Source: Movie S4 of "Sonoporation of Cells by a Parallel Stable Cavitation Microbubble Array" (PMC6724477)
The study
The authors built a PDMS-on-glass microfluidic chip with rectangular cavities in the channel sidewall. Each holds an air microbubble about 40.8 µm across. A piezoelectric transducer at 107 kHz makes the bubbles oscillate, and the authors test what this does to membrane permeability in suspended human MDA-MB-231 breast cancer cells.

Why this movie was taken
It follows cells near a bubble at different acoustic pressures, in still fluid containing propidium iodide (PI; red). PI enters only cells with a damaged membrane and fluoresces once bound to DNA or RNA. The movie opens with a title card, "Sonoporation Process". Pressure (kPa) and a clock in seconds are printed on the images; the last section is 64.1 kPa. Which other pressures appear, their order, and whether the clock restarts are not certain. The drawn white outline is unlabelled but fits the sidewall, cavity and bubble surface described in the paper. Bright-field views may also be included. Scale bar 10 µm.

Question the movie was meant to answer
Does PI signal in a cell near the bubble change during ultrasound, when, and does this differ with acoustic pressure?

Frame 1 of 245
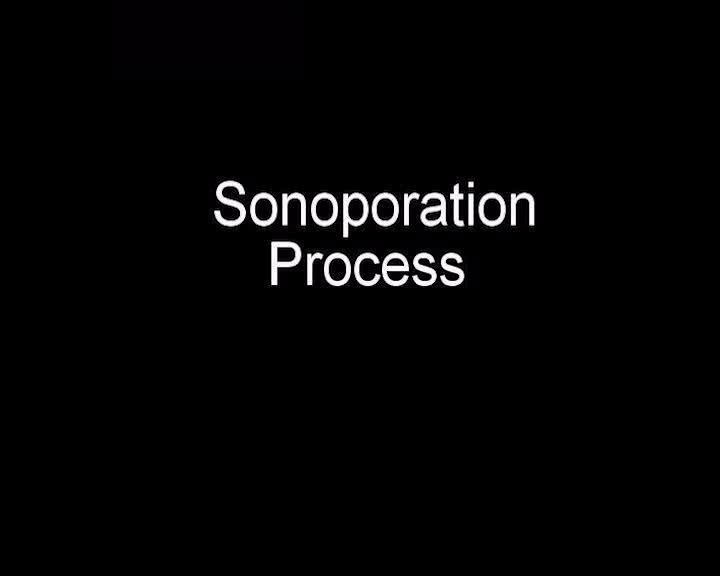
The system is a suspended MDA-MB-231 breast cancer cell beside an air bubble held in a sidewall cavity. The cell's plasma membrane, a lipid bilayer a few nanometres thick and tied to the actin cortex beneath it, normally keeps out propidium iodide, a charged dye that fluoresces weakly until it binds DNA or RNA. An intact cell should therefore stay dark, and a rise in PI signal reports dye that has crossed a breach and reached nucleic acid.

At 107 kHz the bubble surface oscillates and, in similar devices, drives microstreaming in the surrounding fluid, which can pull cells close and shear their membranes. If the stress opens pores, PI should enter and accumulate. From other work, small wounds can reseal within seconds to minutes with the help of calcium influx and vesicle fusion, whereas larger ones kill the cell. PI alone shows entry, and a plateau could mean either resealing or saturated binding. The experiment asks whether and when entry begins, and how acoustic pressure alters it.

The state of the cells is still unknown, because this frame is only the title card, "Sonoporation Process". It shows no cell, bubble or PI signal, so its dark background cannot serve as a baseline for intact membranes.

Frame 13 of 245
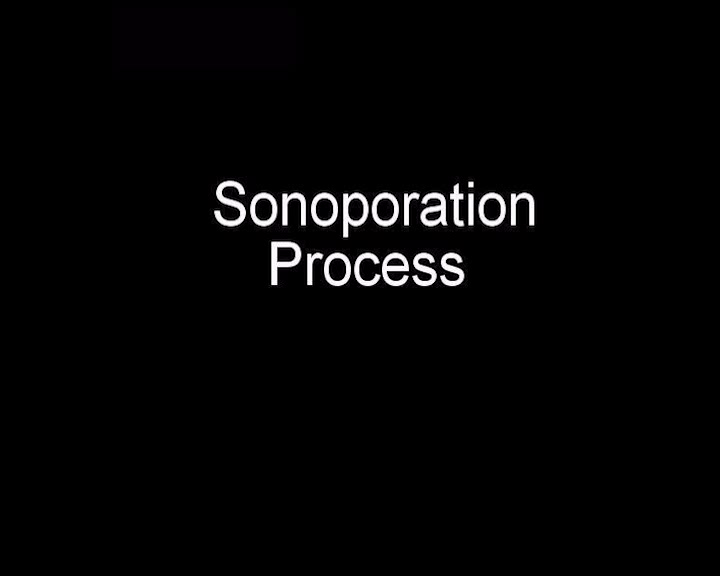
The cells have not come into view yet: the title card is still showing, so this interval says nothing about whether any MDA-MB-231 membrane is intact or breached, and no ultrasound exposure time can be counted from it.

When the cells do appear, the first image of each pressure section will matter most. A cell that already carries PI signal before or at the start of sonication was probably damaged earlier, for example during detachment and loading, whereas a cell that starts dark and brightens while the bubble oscillates would point to a breach opened during exposure.

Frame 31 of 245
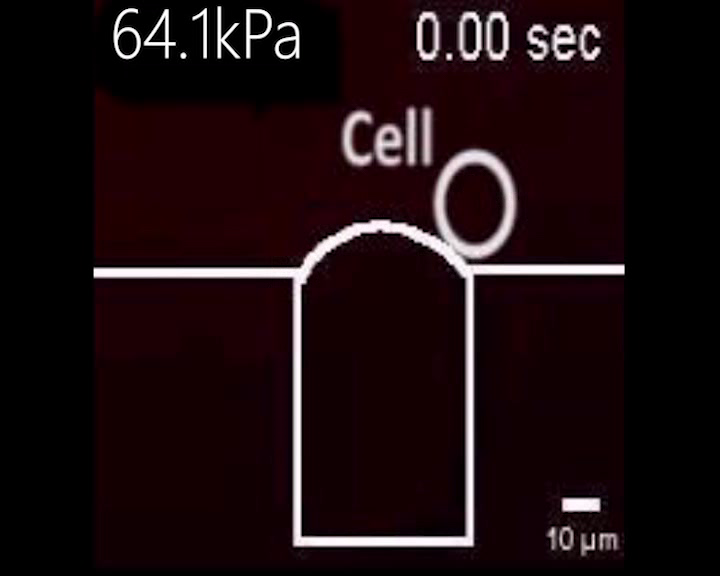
The MDA-MB-231 cell begins the 64.1 kPa run with a membrane that appears to be keeping PI out: at 0.00 s the area inside the drawn oval is no brighter than the surrounding fluid. This is the dark baseline needed, and it argues against major damage during detachment and loading, though a small or already resealed wound could go unnoticed. The faint glow in the channel is probably unbound PI plus camera background.

The cell sits against the bubble's curved surface, near where it meets the sidewall. In other oscillating-bubble systems, streaming and shear are steepest within micrometres of the interface, so the membrane facing the bubble is probably the most heavily stressed. Acoustic attraction may hold the cell there, or it may simply have settled. The oval marks its place rather than its true shape, so it cannot show deformation. Whether zero marks ultrasound onset is not stated.

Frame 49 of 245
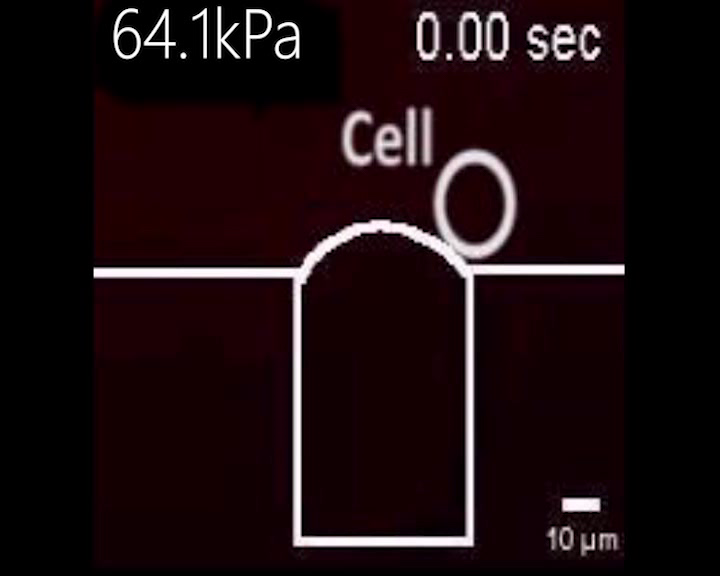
The MDA-MB-231 cell still shows no PI entry, but no experimental time has passed: the clock stays at 0.00 s and the area inside the oval remains as dark as before, so this is probably one opening image held on screen. The unchanged darkness therefore repeats the baseline already described. It does not show that the membrane withstood 64.1 kPa for any length of time, nor that pore opening is delayed.

The lack of brightening also cannot be read as slow dye uptake. Once a pore opens, PI must diffuse in and bind RNA or DNA before the cell brightens, so even a prompt breach would show with some lag, and only the advancing clock can reveal that lag.

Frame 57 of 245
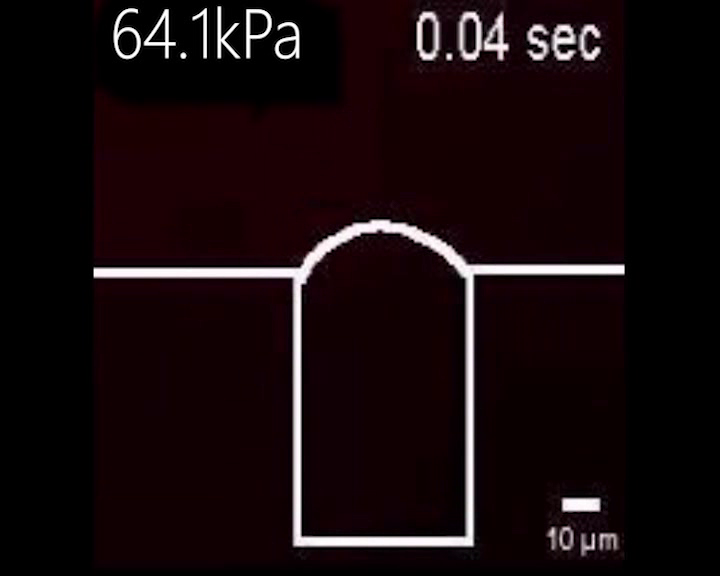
The MDA-MB-231 cell shows no detectable PI accumulation in the first 0.04 s of the run: the place beside the bubble where it was marked stays as dark as the fluid around it. The oval and label have been removed, so this is not evidence that the cell was swept away, but an unstained cell is invisible in this channel and its exact position can no longer be checked.

If ultrasound began at zero, the bubble has already gone through about 4,300 oscillations at 107 kHz, so the membrane may have been loaded many times over. Even so, the darkness does not show that it is intact. Through a small pore, only a little PI would probably enter in 40 ms, and it must still bind RNA or DNA before it fluoresces strongly. A fresh breach below detection and an unbroken membrane therefore look alike here; sustained local brightening would separate them.

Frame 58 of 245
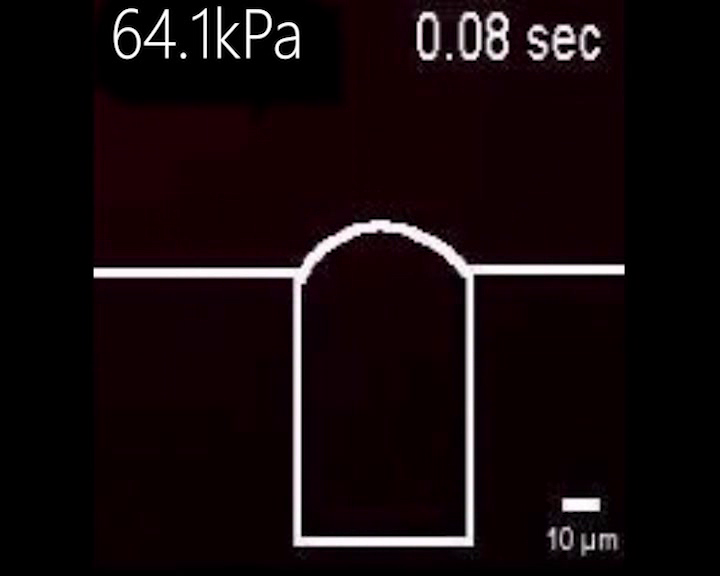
The MDA-MB-231 cell still shows no detectable PI entry at 0.08 s: no local bright spot has formed beside the bubble, where the cell was marked. The slight dimming of the fluid is diffuse and probably reflects the camera background or video compression, so it does not report dye leaving or entering a cell.

The continued darkness adds only a weak limit. A small dye such as PI would probably need roughly a tenth of a second or more to diffuse across a cell about 10–20 µm wide, and binding to RNA and DNA would slow its spread further. Even a sizeable pore opened within this interval might therefore have stained only a thin patch of cytoplasm beneath the wound. If a breach forms, the first signal should probably be such a patch, with the nucleus brightening later. Nothing here yet separates an intact membrane from a very recent wound.

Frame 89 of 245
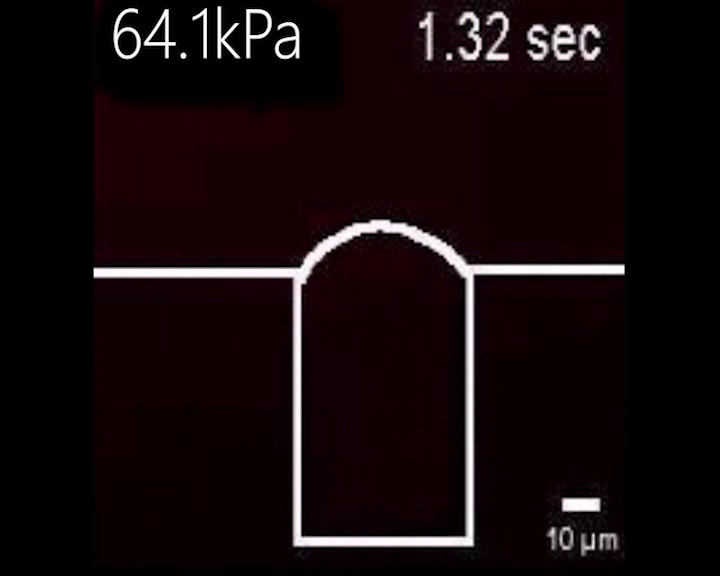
The MDA-MB-231 cell still shows no PI accumulation by 1.32 s. The bubble's edge, where the cell was marked, stays as dark as the surrounding fluid, apart from faint patches no larger than the background flicker.

This darkness says more than it did at 0.08 s, because the interval is now well beyond the rough time PI would need to cross a cell. A large, lasting breach opened at the start would probably have produced a bright patch by now, so immediate gross rupture looks unlikely. Small or quickly resealed pores could still admit too little dye to detect.

If ultrasound began at zero, the bubble has oscillated about 140,000 times. The membrane and its cortex may then be withstanding the load, or weakening gradually before failure. A later ultrasound onset, or a cell not yet held firmly against the bubble, would look the same, so the delay cannot yet be credited to membrane strength.

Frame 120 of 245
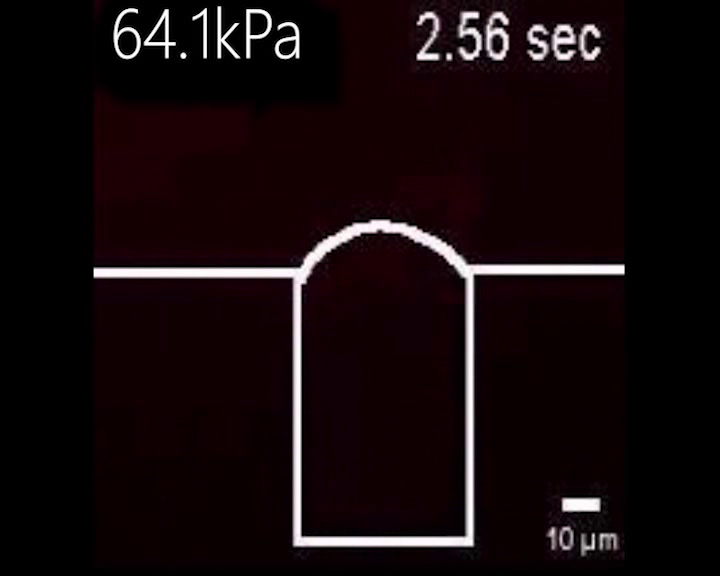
The MDA-MB-231 cell is probably beginning to take up PI, though the signal is still faint. Up to 1.96 s the fluid beside the bubble stays dark. From about 2.2–2.3 s a glow rises just off the bubble's shoulder, between its crest and the sidewall, and it strengthens gradually through 2.56 s. It is roughly 10–20 µm across, about the size of a cell. The glow is no brighter than the brightest background patches, but the fluid at the mirror-image shoulder, over the crest and elsewhere in the channel stays flat while this place alone brightens, so camera drift or general background cannot explain it.

PI is probably entering through a small breach and binding cytoplasmic RNA first. Such a weak, gradual start would fit limited dye entry better than wholesale rupture. A delay of about two seconds could reflect cumulative membrane fatigue, late ultrasound onset, slow build-up to detection, or a cell only now carried into focus or against the bubble.

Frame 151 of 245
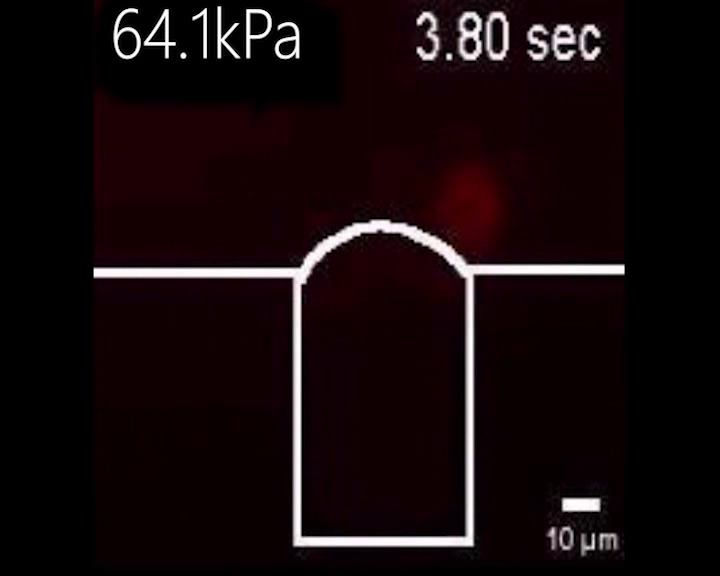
The MDA-MB-231 cell is now clearly taking up PI, so its plasma membrane has been breached. The faint glow beside the bubble's shoulder keeps strengthening through 2.76 s, then climbs much faster from about 2.8 s, and by 3.40 s it is a distinct body about the size of a whole cell.

Up to 3.20 s the glow is hazy and strongest toward the bubble's crest. Between about 3.20 and 3.28 s it hops roughly 6 µm toward the sidewall and slightly off the bubble, arriving where the cell was first marked. The place it leaves dims as the new place brightens, so the cell itself has moved, probably thrown by streaming. Dye spreading and binding through the cytoplasm would not empty the first site. The early bubble-side glow therefore cannot show which face of the membrane was breached, even if the bubble-facing side probably feels the highest shear.

The signal goes on building to 3.80 s with the cell almost still, which suggests continued entry through a limited breach. The slightly dimmer centre at 3.80 s could be a nucleus not yet stained, but compression makes that uncertain. Neither resealing nor death can be judged yet.

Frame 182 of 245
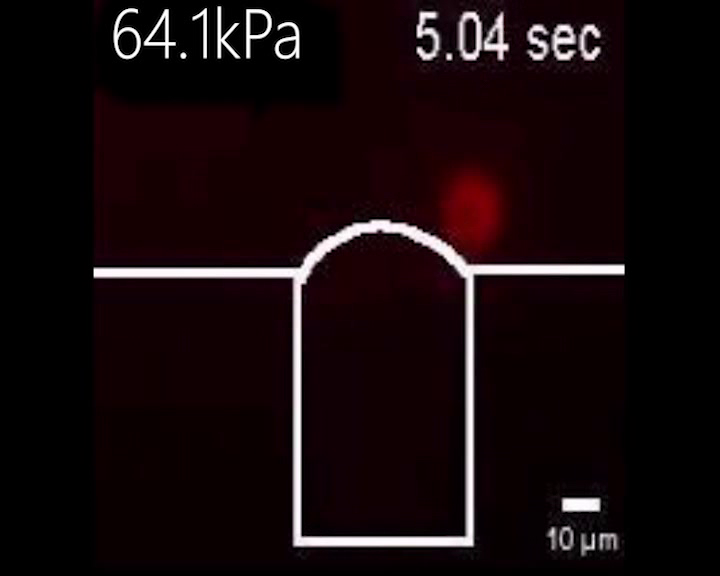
The MDA-MB-231 cell keeps accumulating PI, so dye delivery to its RNA and DNA continues about two seconds after uptake became clear. From 3.80 to 5.04 s the signal summed over the whole cell grows by more than half while staying confined to one cell-sized body beside the bubble. That fits PI binding inside a cell that remains whole, with no sign of it bursting and spilling stained contents.

The cell also moves: it lies about 2 µm farther from the sidewall at 4.20–4.44 s, then returns toward the bubble's shoulder by 4.56–4.64 s. It is probably being rocked by streaming while attraction holds it near the interface. Its centre brightens on the return partly because the stained body tightens, so refocusing adds to uptake there.

From 4.64 s the centre hardly brightens as the stained body broadens again, yet the summed signal climbs at nearly its earlier pace. The apparent pause at the centre is therefore motion or defocus, and gives no sign of resealing or of binding sites running out. The dim centre comes and goes, so it cannot be assigned to the nucleus.

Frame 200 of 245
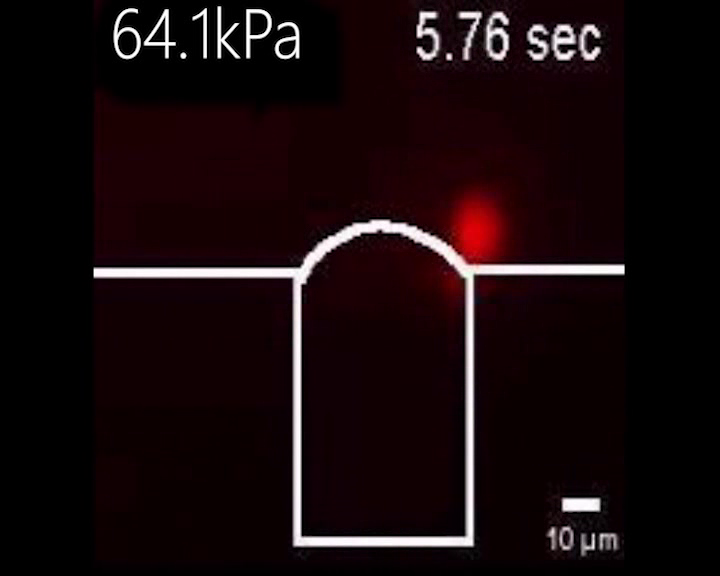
The MDA-MB-231 cell continues to take up PI while being moved toward and away from the bubble. Its signal shifts about 4–5 µm closer to the junction of bubble and sidewall by 5.16 s, jumps back by 5.20 s, then settles close again from about 5.4 s through 5.76 s. In similar devices streaming carries cells while a secondary acoustic force draws them onto the bubble (PMC10899490), and these two probably produce this motion.

Each approach makes the stained body smaller and brighter, and each retreat makes it broader and dimmer, so the cell is probably also moving through focus or turning. These size changes are therefore not evidence of shrinkage. The signal summed over the whole cell changes little at each jump but rises by roughly a third from 5.04 to 5.76 s, and the centre is brighter at 5.76 s than in the similarly compact view at 5.16 s. Both support real accumulation.

Continued entry through a persistent or repeatedly reopened breach is likely, although spread of dye already inside to nuclear DNA could contribute. The faint glow across the bubble surface is probably reflected cell fluorescence, not leaked contents.

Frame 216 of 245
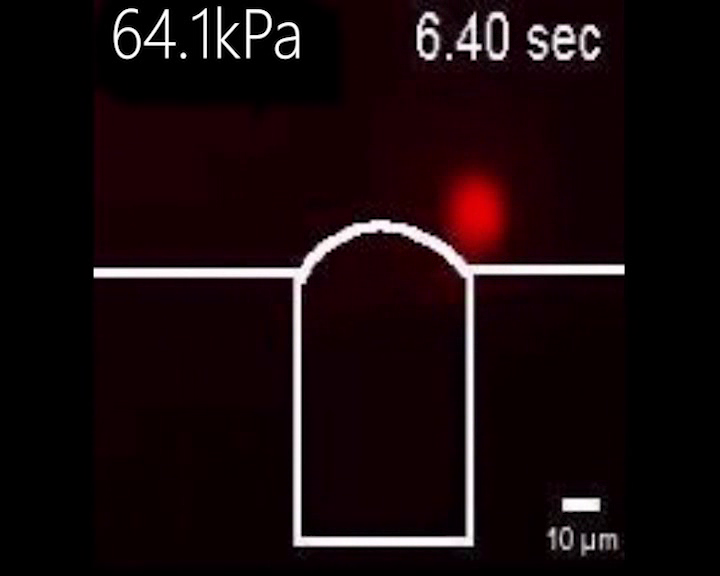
The MDA-MB-231 cell is holding more PI: the signal summed over the whole cell rises by roughly a quarter between 5.76 and 6.40 s. When it retreats about 3–4 µm from the bubble at 6.20 and 6.40 s, its centre still dims by roughly a tenth to a fifth and the stained body widens, as on earlier retreats, but the summed signal does not fall. That pattern fits a cell moving through focus while its dye load keeps growing. The centre now stays filled even when the cell is away from the bubble, which fits continued binding to RNA and perhaps nuclear DNA, although a near-limit display could hide structure.

The cell stays close to the interface until about 6.08 s, then moves out, in and out again within roughly 0.3 s. This rocking is thousands of times slower than the 107 kHz oscillation, so it probably reflects unsteady streaming and attraction acting on the whole cell. The faint glow inside the cavity corner weakens on each retreat, favouring reflected or scattered cell fluorescence over leaked contents. The stained body remains whole, but neither resealing nor survival can be judged.

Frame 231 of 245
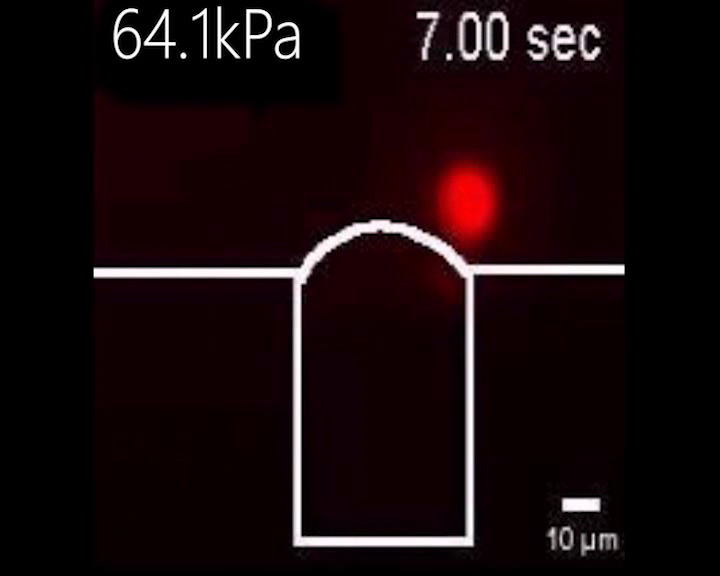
The MDA-MB-231 cell continues to gain PI signal about four seconds after uptake became clear, with no sign of resealing. From 6.40 to 6.60 s it brightens almost in place, so approach to the bubble cannot explain this rise. The signal summed over the whole cell is also growing more than twice as fast as it did between about 3 and 4.6 s. In HeLa cells given a single ultrasound pulse, PI uptake was fitted by a curve that levels off (PMC5832802). A quickening rise therefore suggests a breach that persists or widens, perhaps under continuing ultrasound, or dye reaching nuclear DNA. By 6.92–7.00 s its edge is crisper, so better focus may contribute, and displayed brightness may not be strictly proportional to dye.

The rocking quiets in this interval. The cell drifts about 3 µm toward the bubble's crest and about 2 µm away from the sidewall, probably carried by streaming while attraction keeps it near the interface. The faint glow in the cavity corner strengthens slightly as the cell brightens, again favouring reflected or scattered fluorescence.

The cell's centre now looks uniform and reaches the display's limit from about 6.7 s, so a plateau there would not prove resealing or full binding. The stained body remains compact, without visible spillage, but its survival is unknown.

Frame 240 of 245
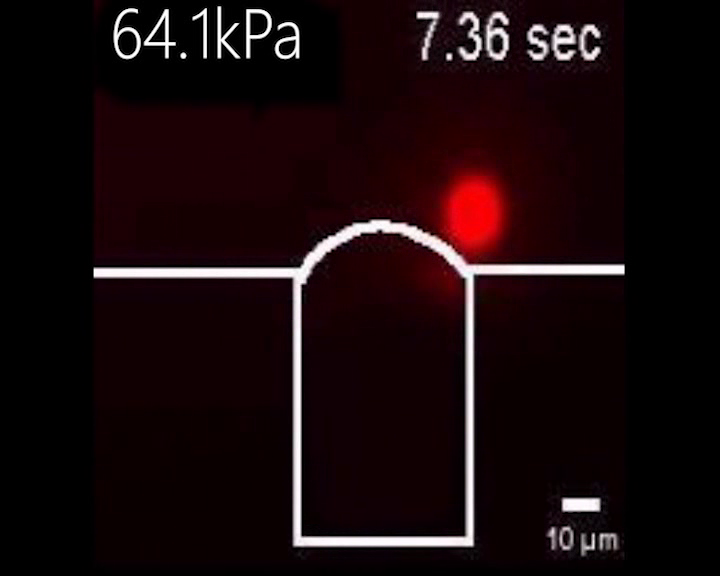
The MDA-MB-231 cell still appears to be gaining PI, even though its centre can no longer show it. The centre stays at the display's limit from 7.00 to 7.36 s, so its plateau reports neither resealing nor filled binding sites. Over the same time the brightly stained area and the signal summed over the cell each grow by roughly 15%, which fits continued dye entry and binding, although glare around so bright a cell probably adds to both. The lack of fading or spillage argues against gross rupture, yet PI bound to nucleic acid would remain even if the membrane stayed leaky.

The cell moves a little farther toward the bubble's crest until about 7.12 s, then drifts back about 4 µm toward the shoulder and sidewall, reversing its earlier drift. Streaming and attraction probably still move it without freeing it from the bubble. The cavity-corner glow strengthens as it approaches, again fitting reflected or scattered light.

At 64.1 kPa, this cell went from dark to strongly stained after a delay of a little over two seconds. Without another pressure or an unsonicated cell shown, the pressure dependence remains untested here.

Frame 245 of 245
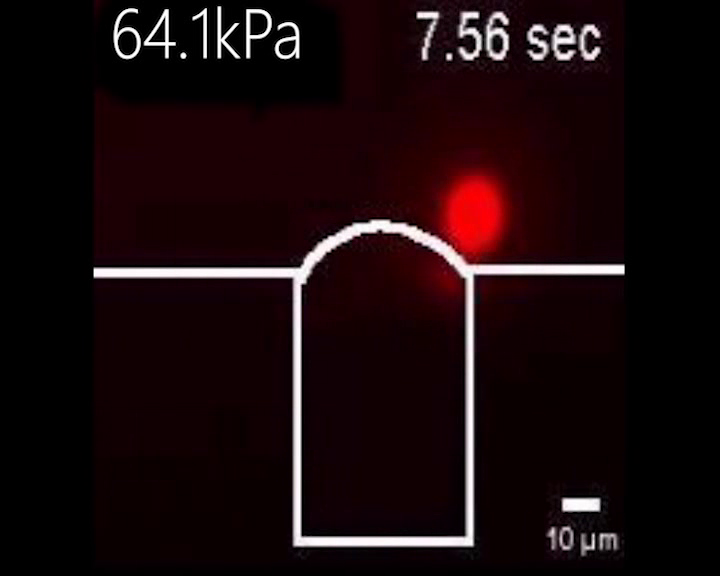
The MDA-MB-231 cell ends the run heavily loaded with PI and still held beside the bubble. From 7.36 to 7.56 s its summed signal creeps up by only about 5%, with the centre at the display's limit, so a true slowing of uptake cannot be told from a clipped display. Its drift toward the sidewall has stopped, and the remaining shifts are about a micrometre or less, so streaming and attraction are probably close to balance at the bubble's shoulder.

The stained body is roughly 16 µm across, close to a whole suspended cell; a trapped cell in this study's bright-field movie is about 14 µm wide. That fits PI bound to cytoplasmic RNA as well as nuclear DNA, although glare from the near-limit signal could enlarge a smaller stained region. The oval outline is not evidence that the cell is being stretched: this picture appears drawn out by about a third away from the sidewall, since the cavity here looks much deeper for its width than in the companion bright-field movies, where the trapped cell is round.

The cell has not visibly burst or lost its stain, but the recording ends before resealing or death could be told apart. A second dye added after ultrasound would test whether the membrane had closed, and later viability staining would test survival.

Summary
An intact MDA-MB-231 plasma membrane keeps PI out. A bubble driven at 107 kHz is thought to stress that membrane through streaming and shear, and any breach lets PI reach RNA and DNA, where it fluoresces. At 64.1 kPa the marked cell beside the bubble's shoulder began dark at 0.00 s and showed no detectable uptake through 1.96 s. A faint, local rise began at about 2.2–2.3 s and steepened from about 2.8 s, when uptake became unmistakable. The signal summed over the cell then kept climbing to the end, more than twice as fast after 6.4 s as at 3–4.6 s. That fits continued entry through a breach that persisted or widened, with binding to nuclear DNA possibly contributing, and shows no sign of resealing. Meanwhile the cell hopped about 6 µm at 3.20–3.28 s and rocked by 2–5 µm until 6.4 s, probably under competing streaming and acoustic attraction. Moving through focus changed the brightness of its centre but hardly the total. From about 6.7 s its centre was at the display limit. At 7.56 s it remained one compact, strongly stained body, with later resealing and survival unknown.

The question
The movie answers this partly. PI signal in the cell near the bubble clearly rises: it is absent at 0.00–1.96 s (frames 31–89 and the start of the interval ending at frame 120), faint but localised at 2.56 s (frame 120), clear by 3.80 s (frame 151), strong at 6.40 s (frame 216) and at the display limit by 7.56 s (frame 245). This shows a membrane breach during the run, but ultrasound onset is not marked and there is no unsonicated control, so timing relative to ultrasound and causation are inferred. The pressure comparison is not answered, because only 64.1 kPa and one cell are shown.

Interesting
The cell took up PI only after a little over two seconds. Its membrane and cortex may fatigue before failing, though late ultrasound onset, gradual capture or a detection threshold could explain the delay. Confidence is high for the delay, low for fatigue. Recording an ultrasound trigger across many cells, with and without actin disruption, would test it.

Uptake quickened late in the run, whereas PI in HeLa cells given a single pulse was fitted by a curve that levels off (PMC5832802). Continuing ultrasound may keep the breach open or enlarge it, or dye may be reaching DNA. Confidence is moderate for the quickening, because displayed brightness may not be proportional to dye, and low for its cause. Switching the ultrasound off partway, with unsaturated imaging, would test it.

The cell rocked over tenths of a second while staying near the bubble. Changing contact might reopen pores or alter dye entry. Confidence is high for the motion, low for a link to entry. High-speed bright-field imaging with tracer beads would test it.

The PI signal filled an area about 16 µm across without a persistently distinct nucleus. Abundant cytoplasmic RNA may bind much of the dye, though blur and saturation could hide nuclear staining. Confidence is low to moderate. Confocal imaging with a nuclear marker, plus RNase treatment of fixed, permeabilised cells, would test it.

